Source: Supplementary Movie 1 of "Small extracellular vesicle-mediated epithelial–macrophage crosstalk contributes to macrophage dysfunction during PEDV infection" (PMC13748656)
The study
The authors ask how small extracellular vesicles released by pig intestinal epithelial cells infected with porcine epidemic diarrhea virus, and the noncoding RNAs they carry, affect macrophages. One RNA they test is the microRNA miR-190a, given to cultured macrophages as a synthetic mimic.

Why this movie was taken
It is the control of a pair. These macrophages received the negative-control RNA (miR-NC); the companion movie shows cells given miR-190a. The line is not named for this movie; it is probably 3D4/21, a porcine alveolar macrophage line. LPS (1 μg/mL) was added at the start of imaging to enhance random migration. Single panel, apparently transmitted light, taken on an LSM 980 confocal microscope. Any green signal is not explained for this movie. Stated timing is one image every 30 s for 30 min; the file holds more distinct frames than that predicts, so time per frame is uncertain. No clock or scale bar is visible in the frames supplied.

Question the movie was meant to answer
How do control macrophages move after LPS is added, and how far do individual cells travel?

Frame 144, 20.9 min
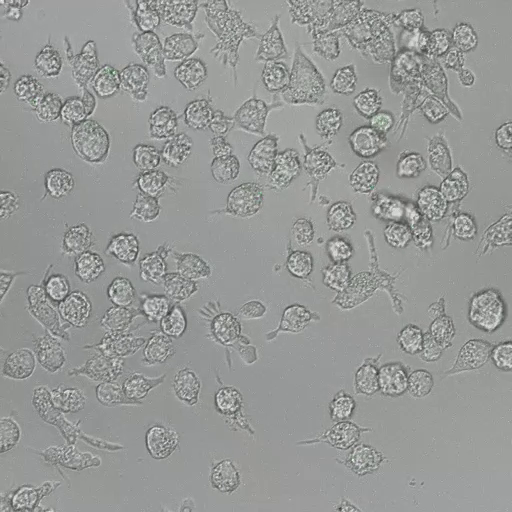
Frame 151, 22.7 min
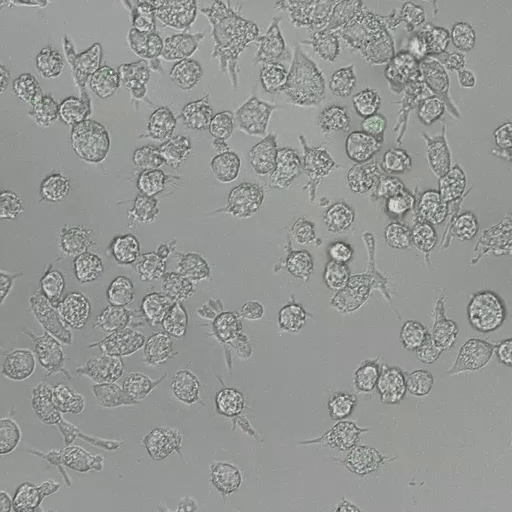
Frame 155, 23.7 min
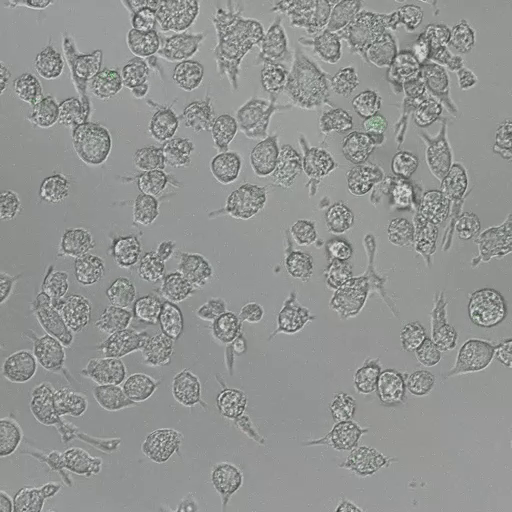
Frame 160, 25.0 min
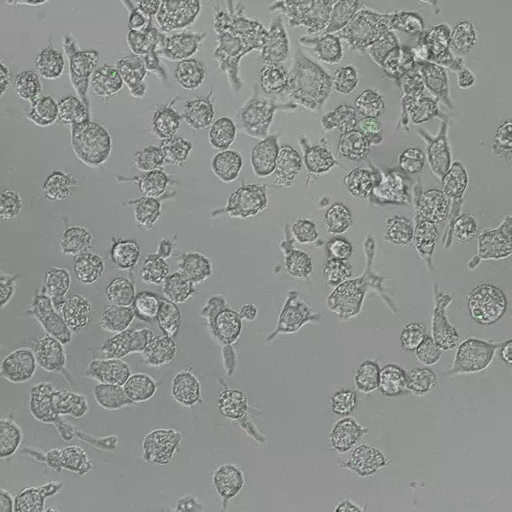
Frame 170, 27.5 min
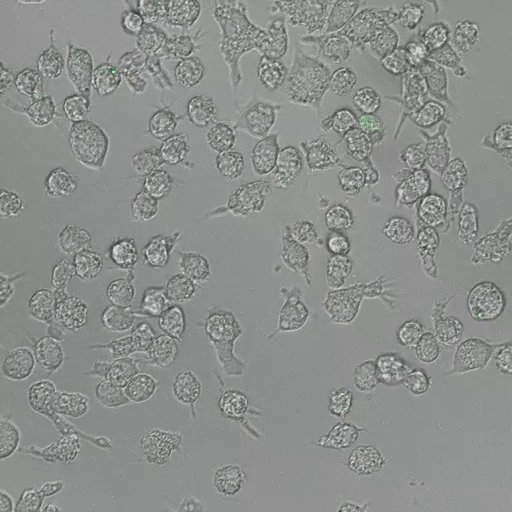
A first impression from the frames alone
One cell gains diffuse fluorescence while losing refractility, and then persists as a pale body. Seen: the cell is compact and bright early on. From about frame 139 it gains a diffuse signal that rises and then holds to the end. Over the same stretch its refractile look fades to a pale, low-contrast disc, with a small dark-edged lobe at its lower side. The cell stays in place and does not fragment. Known: loss of refractility with whole-cell entry of an impermeant dye is typical of lytic membrane failure, and LPS can contribute to pyroptosis in competent macrophages. Inference: this may be one membrane-permeabilisation event caught at its onset. Alternatives are a labelled RNA reaching the cytosol, uptake of a label, or an autofluorescent cell settling into focus. Other compact, bright cells, such as the one in the central stack, gain no comparable signal, so rounding alone does not explain it. It is one cell, and the channel is not identified.

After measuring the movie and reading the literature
A glowing cell that may have settled into focus
One small round cell seems to light up green over about eight minutes, but its glow briefly collapsed and came back when the cell looked out of focus again, so a green cell sinking into the thin layer the microscope reads is more likely than a cell caught bursting.

What would decide this case, a z-stack, was not filmed, and the one population test I could run did not help: among 10 other cells that swung between bright and ordinary looks, 6 were greener when not bright (p = 0.92). What follows therefore concerns one cell, and its cause is inferred.

The cell does turn green. The file holds three versions of one 60-point series: fluorescence (frames 1-60), transmitted light (61-120) and merge (121-180). The unseen frames are thus the raw channel the first reader asked for, and frame 139 is 9 minutes into the film. In that channel the cell goes from 3.7 to 17.3 units, over a cell-free level of 1.27, starting at t17-18 and levelling off near t34, while other cells stay near 2. Meanwhile it changes from a bright, blurred bead to a pale disc.

The main reason to doubt a bursting membrane is one event. At t25 green falls from 13.1 to 4.7 and is back at about 12-13 two frames later, and in that same frame the cell regains its bright, blurred look. The rest of the field does not change. A leaking cell should not lose its stain and refill within a minute; a cell perched on neighbours can bob out of a thin optical section. Without t25 the link between green and look is weaker but remains (rho -0.50, p = 0.047), and in 11 of 16 sizeable changes of look green moved as predicted. The cell was also greener than 99.6% of refractile cell-frames before its supposed onset.

Against this, before onset green did not follow the look (rho -0.09), late green is higher at similar brightness (14.7 against 10.3, two late frames), t16 and t18 look alike but differ in green, and the after-onset match at high brightness is a single frame. I put settling of an already green cell at about 55%, membrane failure at 20%. Why it is green is untested: dead, autofluorescent or labelled.

In the one companion movie no cell turns on; one small blurred cell is green from start to end.

The passages I read use these movies for migration and name no dye or viability stain for them. Fig. 4E could not be opened. LPS pyroptosis at 9 minutes is unlikely, and the probable line is reported not to respond to LPS. The closest opened paper describes pale dead cells after trypan blue. The result is a caution about single-plane fluorescence, of low biological interest.

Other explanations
1. Membrane failure near t17 with an impermeant compound entering, perhaps with settling added: about 20%. For: whole-body signal, plateau, fall in contrast, a lobe near its lower edge, and the counter-evidence listed above. Against: the t25 dip and recovery, signal above peers before onset, no dye found in the Methods passages on these movies, cell-free level near black (1.27). LPS pyroptosis as the cause is about 3%: 9 min is very fast (established knowledge), and the probable line, not named for this movie, is reported not to respond to LPS.
2. Green autofluorescence rising as the cell dies: about 12%. For: needs no dye; other cells are faintly green. Against: the t25 dip.
3. RNA label reaching the cytosol, or uptake: about 8%. No fluorophore found for miR-NC. Bright puncta elsewhere, e.g. (112,70), are present in the first window.
4. Display or compression artefact: about 5%. Separate TL, fluorescence and merge blocks agree, but all are compressed video of a weak signal.
Rivals 1-3 are untested: no stain, unlabelled or no-LPS control was filmed.

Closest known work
Nearest opened: PMC6980413 (passages). Dead Jurkat cells turn into dim, diffuse objects in bright field after trypan blue, not after propidium iodide. Same: pale low-contrast cell body. Differs: dye-induced, other cell, no focus effect. Left as new: nothing established; only one unexplained green cell.
PMC12539023 (opened): 3D4/21 cells gave no IL1B or TNF response to LPS and look epithelial; weakens LPS pyroptosis if this line was used.
PMC5007472 (opened): time-lapse dye entry at single-cell death in bacteria and yeast; known dye, other organisms.
Search abstracts only, not opened: PMC10657445 (NINJ1 and membrane permeabilisation), PMC7822748 (autofluorescent lung macrophages), PMC6092379 (green autofluorescence rises in stressed bacteria), PMC5943362 (holding focus in time-lapse).

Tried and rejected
Merge-only artefact: rejected, raw channel shows the rise. Whole-field focus or gain change: rejected, other cells stay near 2.0 and field sharpness drifts slowly, 7.7 to 6.5. Tracking error at t25: rejected, the largest disc mean within about 10 px is 4.7. First tracking pass was off-centre in some frames and was replaced. Halo depth is unreliable: a neighbour intrudes at about t39-45, and its own tests are weak (detrended t17-33 rho 0.44, p = 0.08; t17-28 0.67, p = 0.017; plateau -0.20, p = 0.32). General focus gating in other cells: not shown (6 of 10, p = 0.92). A check returned nothing and was rerun. A second spot near (412,101), 9.2 at t40-46 then 4.6, lies in a moving overlapping cluster and was not pursued.

